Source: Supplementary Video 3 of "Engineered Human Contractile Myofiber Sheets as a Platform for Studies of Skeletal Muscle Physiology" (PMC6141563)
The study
The authors grow human skeletal muscle myoblasts on a stripe-patterned thermoresponsive surface, add human dermal fibroblasts, and transfer the aligned cell sheet to a fibrin gel containing Matrigel, where the myoblasts differentiate into myofibers. They test the sheet with electrical pulses, drugs and repeated stimulation.

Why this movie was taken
It is part of the drug tests. The medium was replaced with medium containing 50 µM ryanodine, a modulator of calcium release through ryanodine receptors, and electrical pulses (10 V, 1 Hz, 3 ms each) were applied continuously from just after the change. Phase contrast, no fluorescent marker, one grey-scale field of 1066 x 800 µm; the camera ran at 30 frames/s. No clock or labels are visible in the first and last frames; playback speed and any cuts between time points are not stated. Many frames in the file are repeats, so a still stretch may not be real.

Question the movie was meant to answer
Does ryanodine change how the myofiber sheet responds to the electrical pulses, and if so, how and over what time?

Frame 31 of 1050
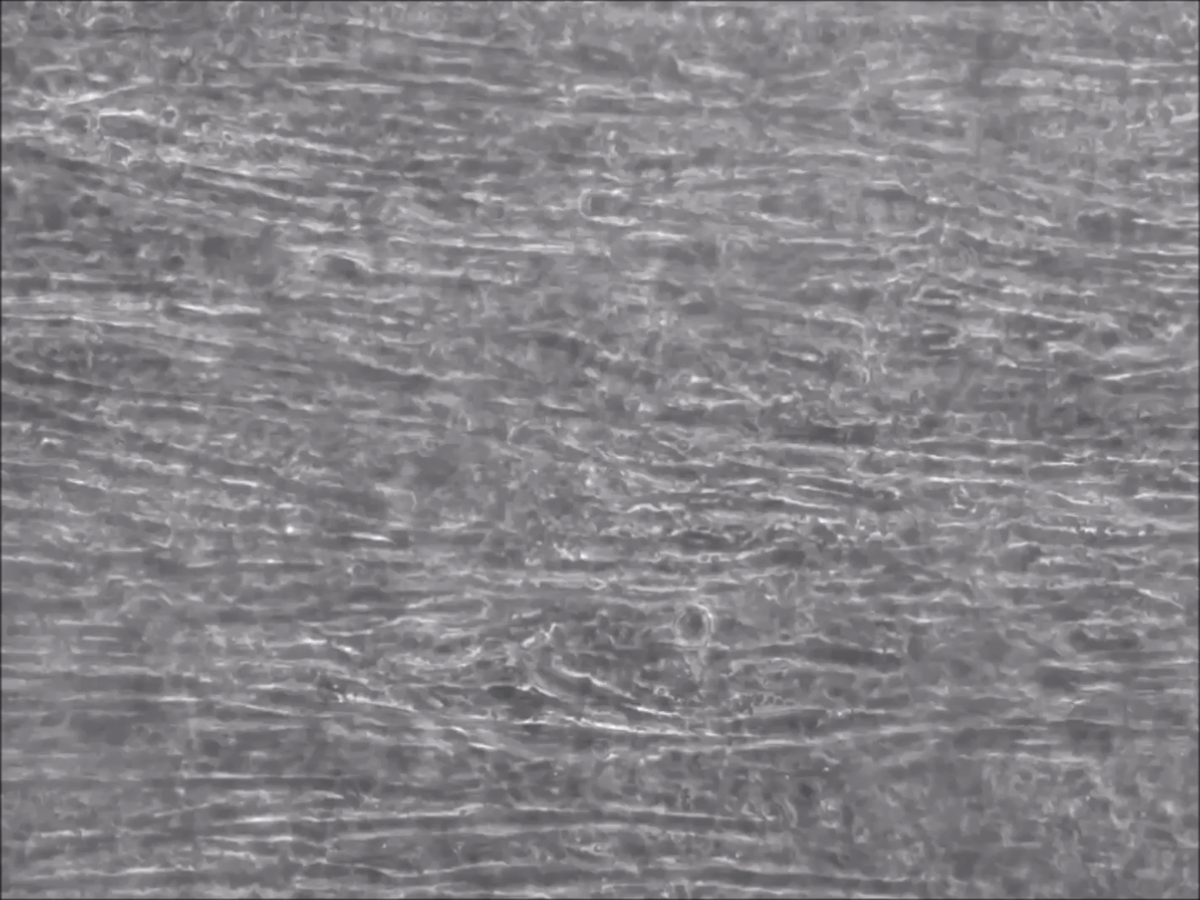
This sheet is a layer of human skeletal myofibers, long multinucleated cells made by myoblast fusion, lying on a compliant fibrin–Matrigel gel that lets them shorten. The opening card reads "Just after the addition of ryanodine (Stimulation at 1 Hz)", so this clip is the starting point of the drug exposure and the fibers are already being paced. In the frame, most phase-bright fiber edges run roughly parallel, so the stripe-patterned alignment has survived transfer and individual pulls should add up along one axis. The rougher texture between and over them probably includes fibroblasts, unfused myoblasts and matrix, which phase contrast cannot tell apart; a rounded body among the fibers may be a detached or dying cell.

In skeletal muscle, each pulse should depolarise the membrane; the voltage sensor Cav1.1 then opens ryanodine receptors (RyR1) in the sarcoplasmic reticulum, calcium frees actin for myosin, and SERCA pumps the calcium back so the fiber relaxes before the next pulse. Ryanodine binds best to open RyR1, so pacing may speed its action. At micromolar doses it typically locks channels in a partly open state, and at higher doses closes them. At 50 µM, then, twitches could fade because stores leak or release is blocked, and a leak outpacing calcium removal could also leave the fibers in sustained contracture.

For now the sheet is intact, with no obvious bunching or tearing. One still cannot show whether it is twitching or at rest, so this is the reference position for the fibers.

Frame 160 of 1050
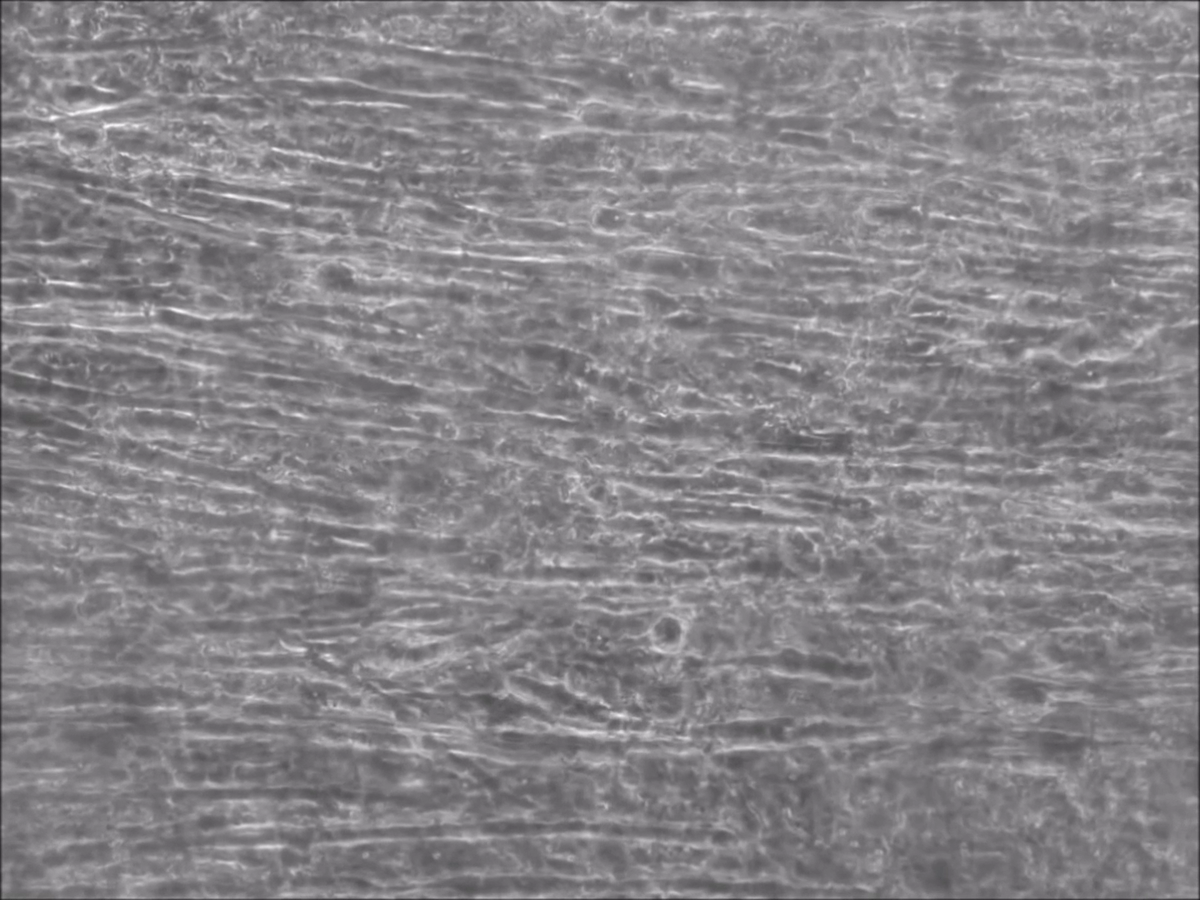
The myofibers contract and relax once per pulse, so at this stage ryanodine has not stopped them from releasing calcium or clearing it again. Five twitches occur in this interval, about 30 frames apart, which is 1 Hz at 30 frames/s. Each carries the rounded body about 26 µm, mostly along the fiber axis, and the first four return it to within about 1 µm of the reference position; the current frame is just past the peak of the fifth.

The pull ranges from a few micrometers at one end of the upper fibers to about 30 µm at the far side of the field, so the fibers in view shorten by roughly 2% rather than simply riding on a moving stage. Activation is quick, reaching its peak within about 0.15 to 0.2 s. Relaxation is half done about 0.25 s after the peak and 90% done by about 0.5 s, leaving a real rest before the next pulse.

The near-full return suggests SERCA still lowers calcium enough between pulses, with no sign of contracture. All five pulls are of similar size, so no fade is evident yet; probably the drug is still penetrating the sheet and binding RyR1, or stores remain full enough. The shared shift toward one side may reflect stronger pulling by fibers outside the field.

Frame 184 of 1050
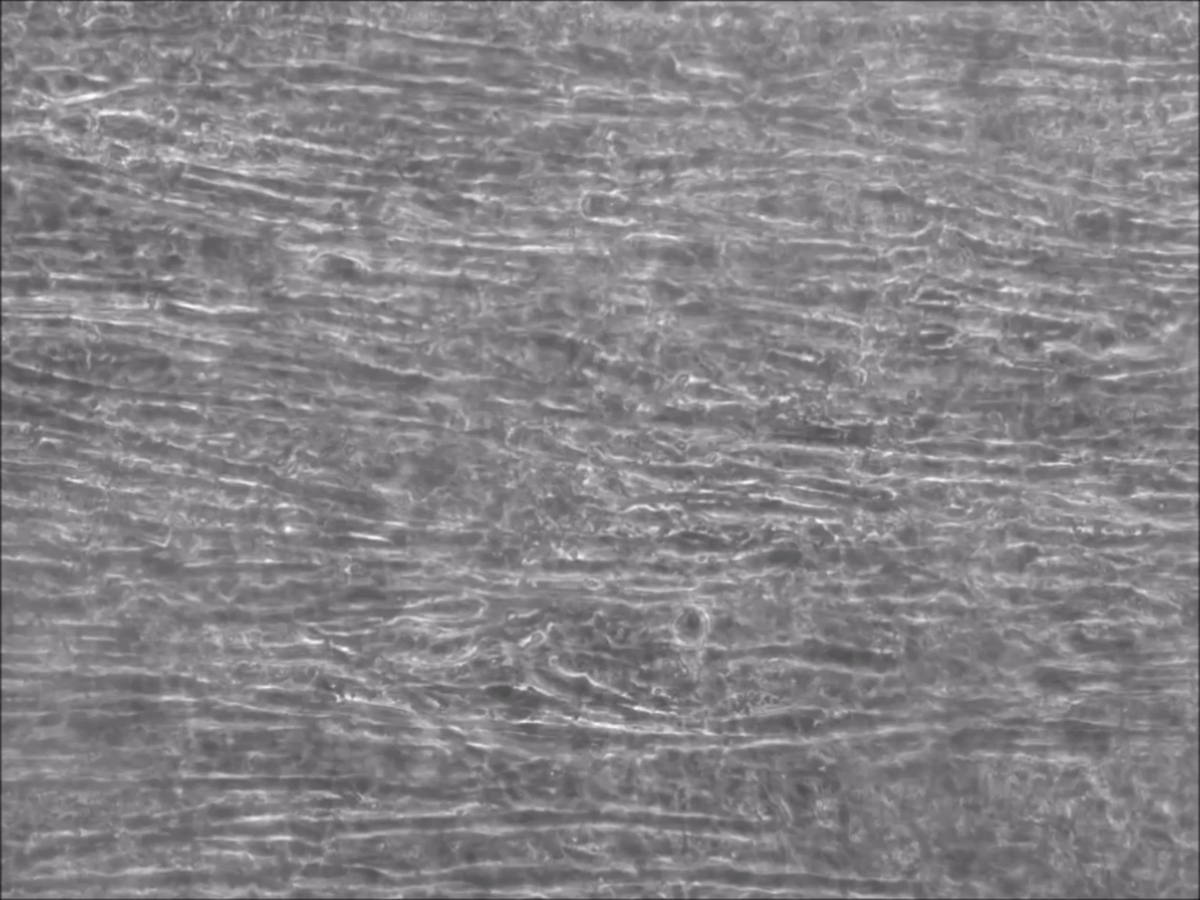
The myofibers relax from the twitch caught in the previous frame, rest, and are just starting the next one, so calcium is still being cleared between pulses. The rounded body slides back about 25 µm along the fiber axis, roughly half of it in the first 6 frames and nearly all within 12 to 15. It then rests for about 8 to 10 frames before moving 2 to 3 µm in the pulling direction at the very end, the onset of another paced twitch. At 30 frames/s that is about 0.4 to 0.5 s of recoil, which leaves room for full relaxation at 1 Hz.

As force falls, myosin heads detach and the stretched gel and passive fibers probably pull the sheet back. Fibers around the rounded body return mainly along their axis, while those in the upper part of the field shift more sideways and less along it, so tension is uneven across the sheet. Many edges also sharpen, as expected when tissue returns to its resting plane. The fibers do not creep back toward the contracted position during the rest, so ryanodine has not yet produced a visible contracture.

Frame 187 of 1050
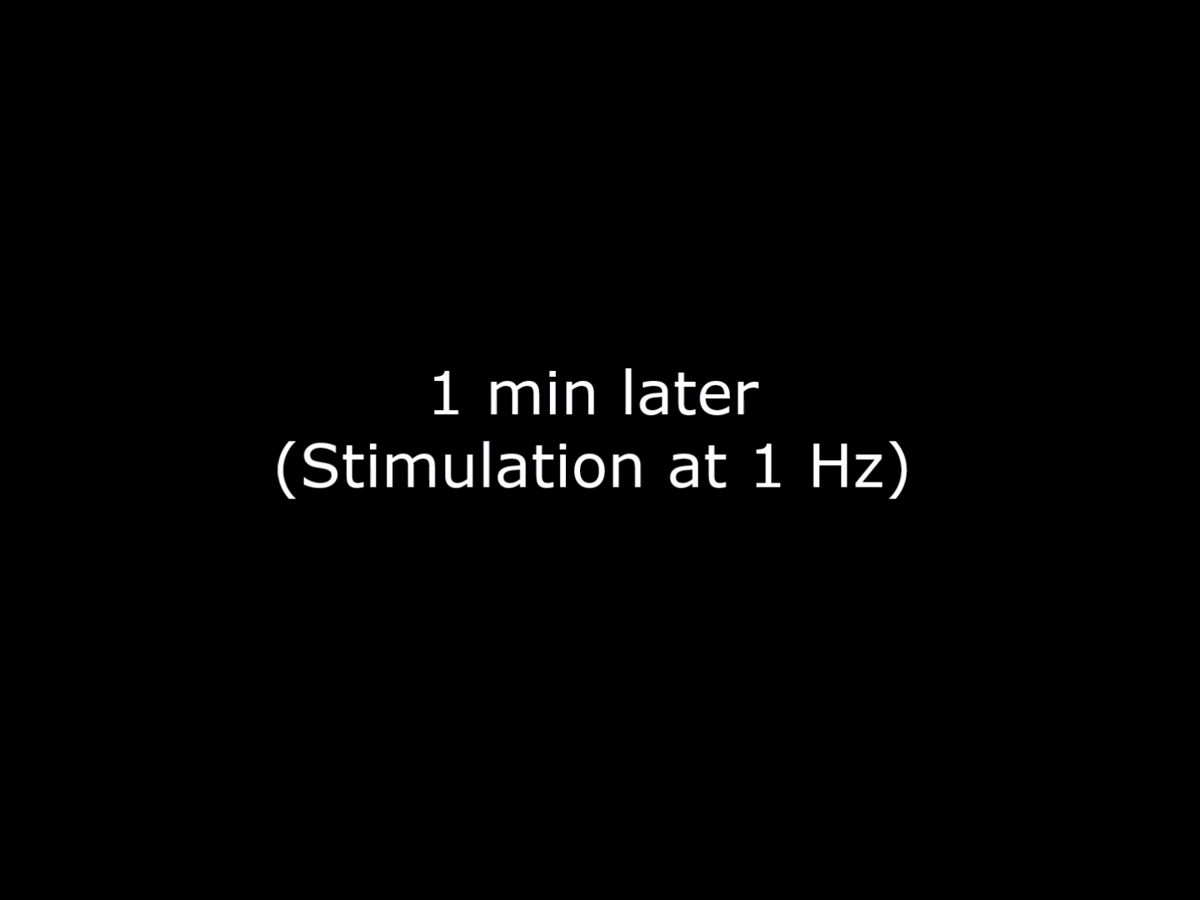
The myofibers are out of view here: a title card reading "1 min later (Stimulation at 1 Hz)" marks a cut in time. The sheet was last seen starting another paced twitch from an unshifted resting position, with no visible contracture. The card supports reading the earlier pulls as paced twitches, and because the film opened with "Just after the addition of ryanodine", the minute most likely runs from the drug addition.

If pacing continued throughout, the fibers received about 60 pulses unseen. Each pulse that triggers release opens RyR1, the state ryanodine binds best, while the drug keeps diffusing into the sheet, so more channels are probably modified by now. The next clip can separate the outcomes. Smaller excursions from the same resting position would suggest weaker calcium release, though fatigue could look similar. A resting position shifted toward the contracted one, or slower recoil, would suggest calcium leaking faster than SERCA and other pumps can clear it.

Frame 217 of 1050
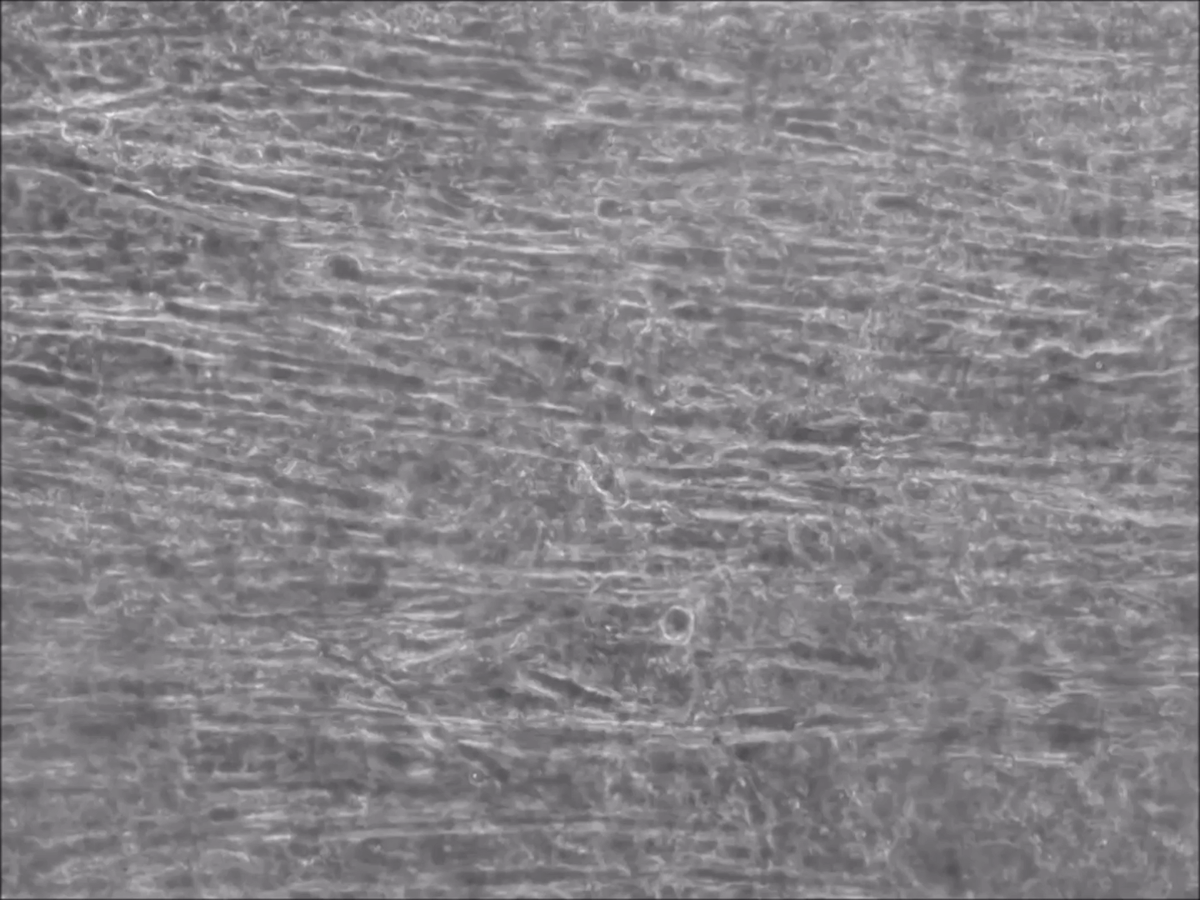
The myofiber sheet is back in view after the stated minute with its structure kept but visibly shorter along the fibers. Long fibers still run roughly parallel, a rounded body remains among them, and no gross bunching, tearing or widespread cell rounding is evident. Any drug effect by now is therefore more likely to lie in calcium handling than in loss of the tissue.

Landmarks spread across the field sit closer together along the fiber axis than in the earlier resting sheet, by nearly 2%: those near and beyond the rounded body lie roughly 10 µm or more in the direction of the earlier pulls, while those at the other end of the upper fibers lie several micrometers the opposite way. A shift of the camera would move everything equally, so the tissue itself has shortened. That fits fibers caught in a twitch or still relaxing, but also fibers held short by leaked calcium, and this view, the only one so far after the cut, cannot tell which. The coming pulses are the better test: return to the original spacing would mean calcium is fully cleared, while a rest position that stays short would point to contracture.

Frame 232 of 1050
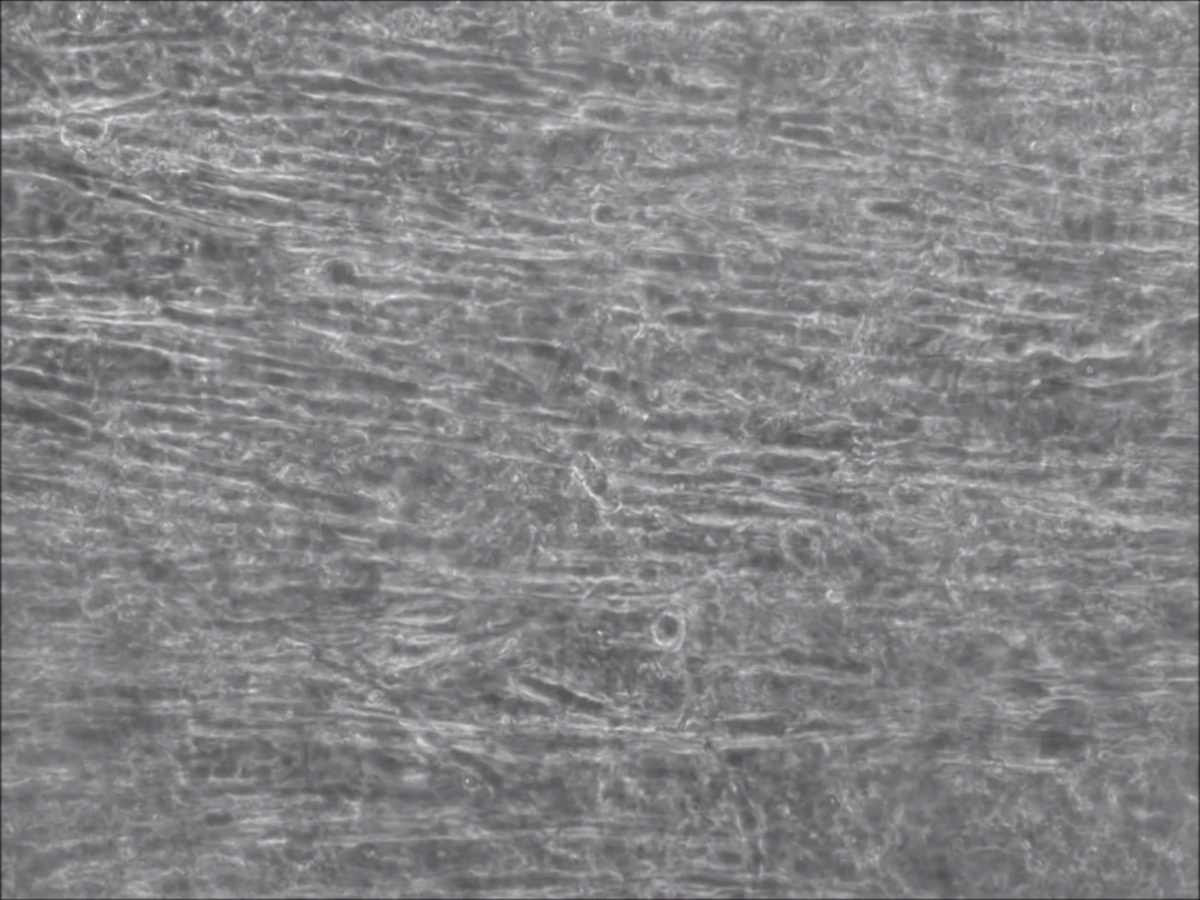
The myofibers still contract after the stated minute, so RyR1 release is not abolished and the stores still hold calcium. They were not fully at rest in the previous frame: the rounded body first creeps about 4 µm along its path and nearly stops, probably the tail of an earlier relaxation. Within the last three frames, about 0.1 s at 30 frames/s, it jumps back about 12 µm, obliquely. That abrupt start fits calcium release triggered by a pulse better than a slow leak-driven contracture.

The pull is uneven. Structures around and beyond the rounded body move several micrometers along the fibers, while those at the opposite end barely move lengthwise, so the tissue between them shortens.

This displacement is about half the earlier 26 µm, although the current frame may precede the peak. The position reached before the pull matters too: the sheet settles there still about 1.5% shorter than its original rest, so some force probably persists between beats, as a ryanodine leak would cause. A passive change in the gel during the cut could contribute, but would not obviously shorten the sheet in the direction of its own pull.

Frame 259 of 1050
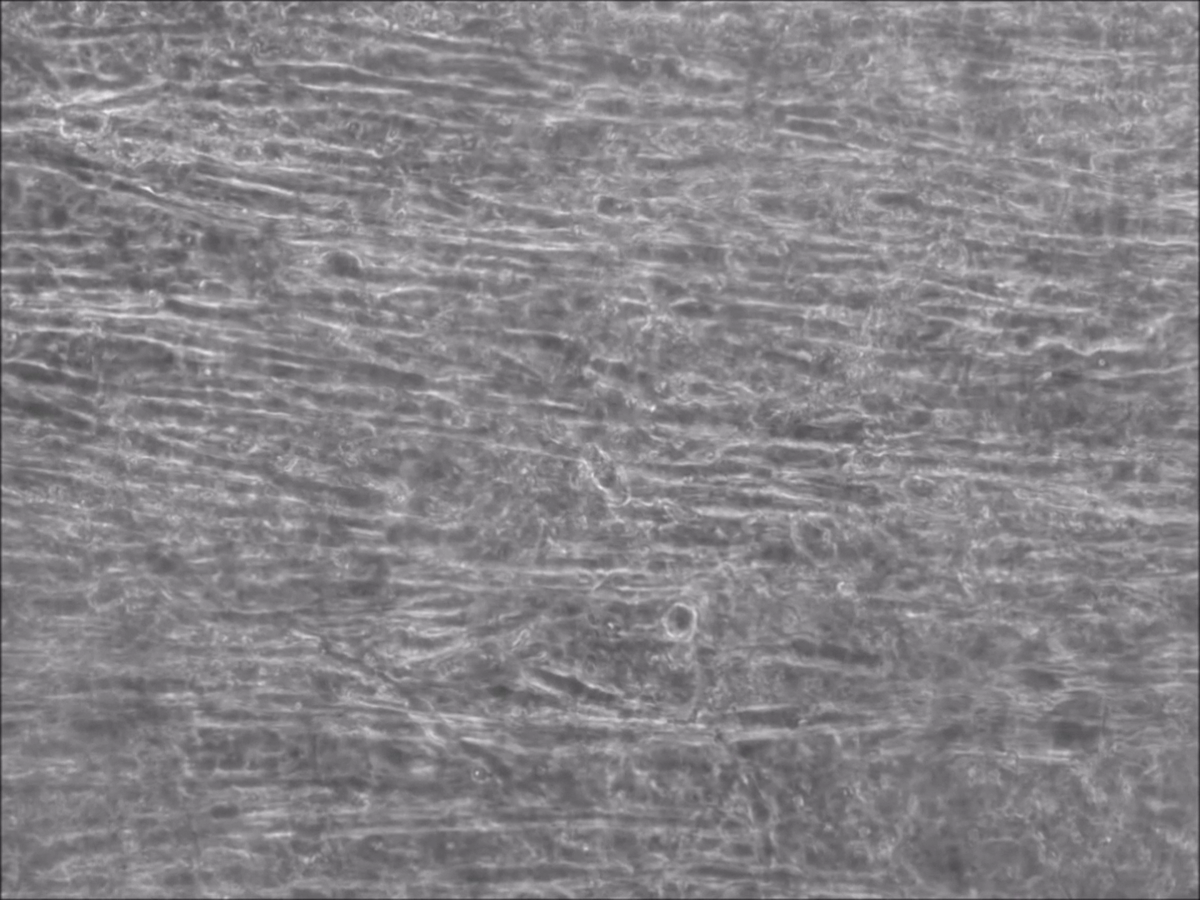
The myofibers are relaxing from the twitch, somewhat more slowly than before the cut. The rounded body drifts back about 13 µm, obliquely along the path it was pulled, half of it about 10 to 12 frames after the peak and 90% by about 22. Before the cut, recoil was half done in about 8 frames and 90% done by about 16. At 30 frames/s the bulk of relaxation has therefore lengthened from about 0.5 s to 0.7 s, and little rest is left before the next 1 Hz pulse.

The twitch peaked close to the previous frame and is about half the earlier 26 µm. Ryanodine-modified RyR1 channels probably leak calcium while SERCA clears it, prolonging force and partly emptying the stores. Fatigue also slows and weakens twitches, and the shortening that now remains at rest reduces how much further the fibers can be pulled. The return to the position just before this pull shows no measurable further build-up of contracture across this single beat.

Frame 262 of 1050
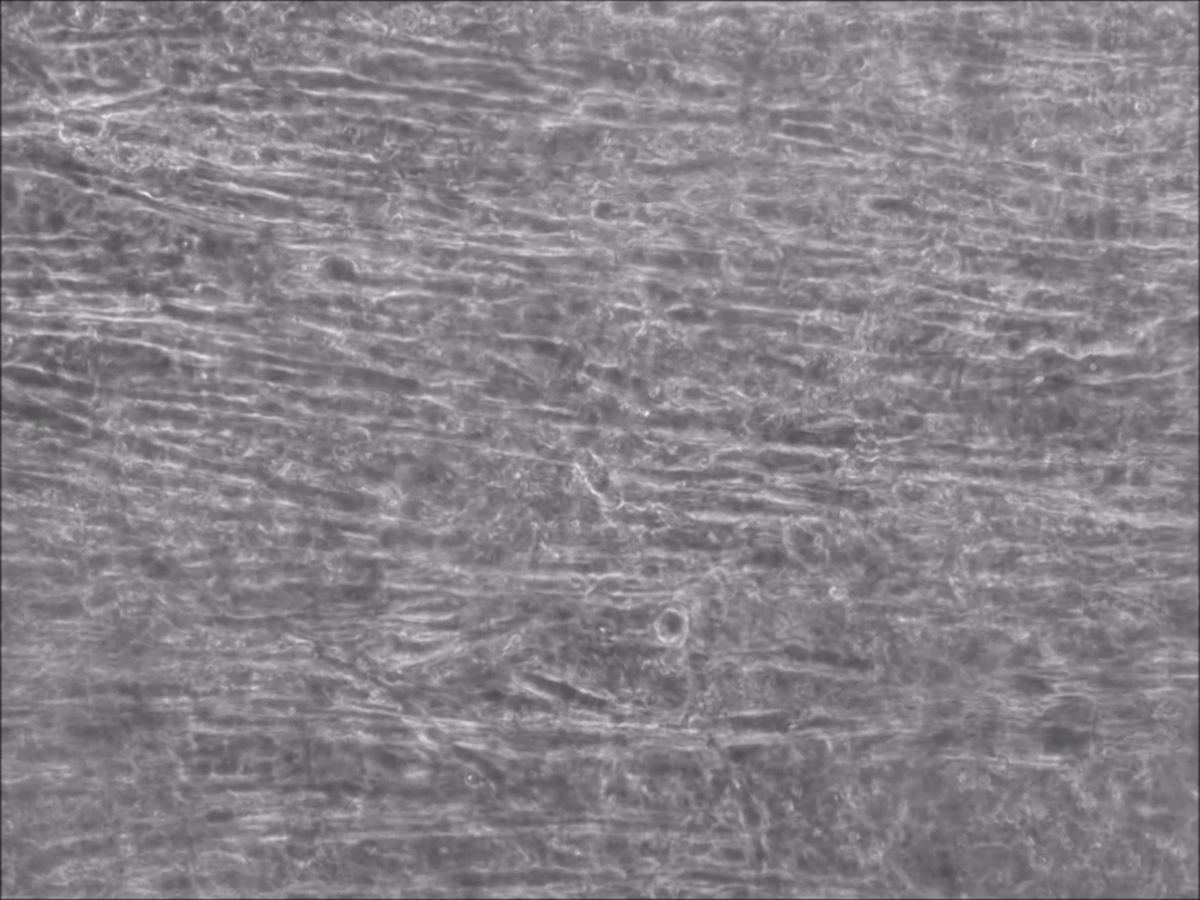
The myofibers are contracting again, so depolarisation still triggers calcium release from RyR1 on this next beat. The rounded body moves about 10 µm along the same oblique path as before, and most of that happens in the first frame of the interval. This pull starts roughly 28 to 31 frames after the last one, about 1 s at 30 frames/s, so the sheet still follows the 1 Hz pacing one twitch per pulse.

The fast rise contrasts with the slow recoil just seen. Triggered release and crossbridge attachment therefore seem relatively spared, while calcium removal or crossbridge detachment is probably what lags, as a RyR1 leak would cause; fatigue remains possible. The excursion is close to the previous 12 µm, so no clear beat-to-beat decline shows, although this pull may not have peaked. Structures around and beyond the rounded body again travel farther lengthwise than those at the opposite end, so shortening stays uneven.

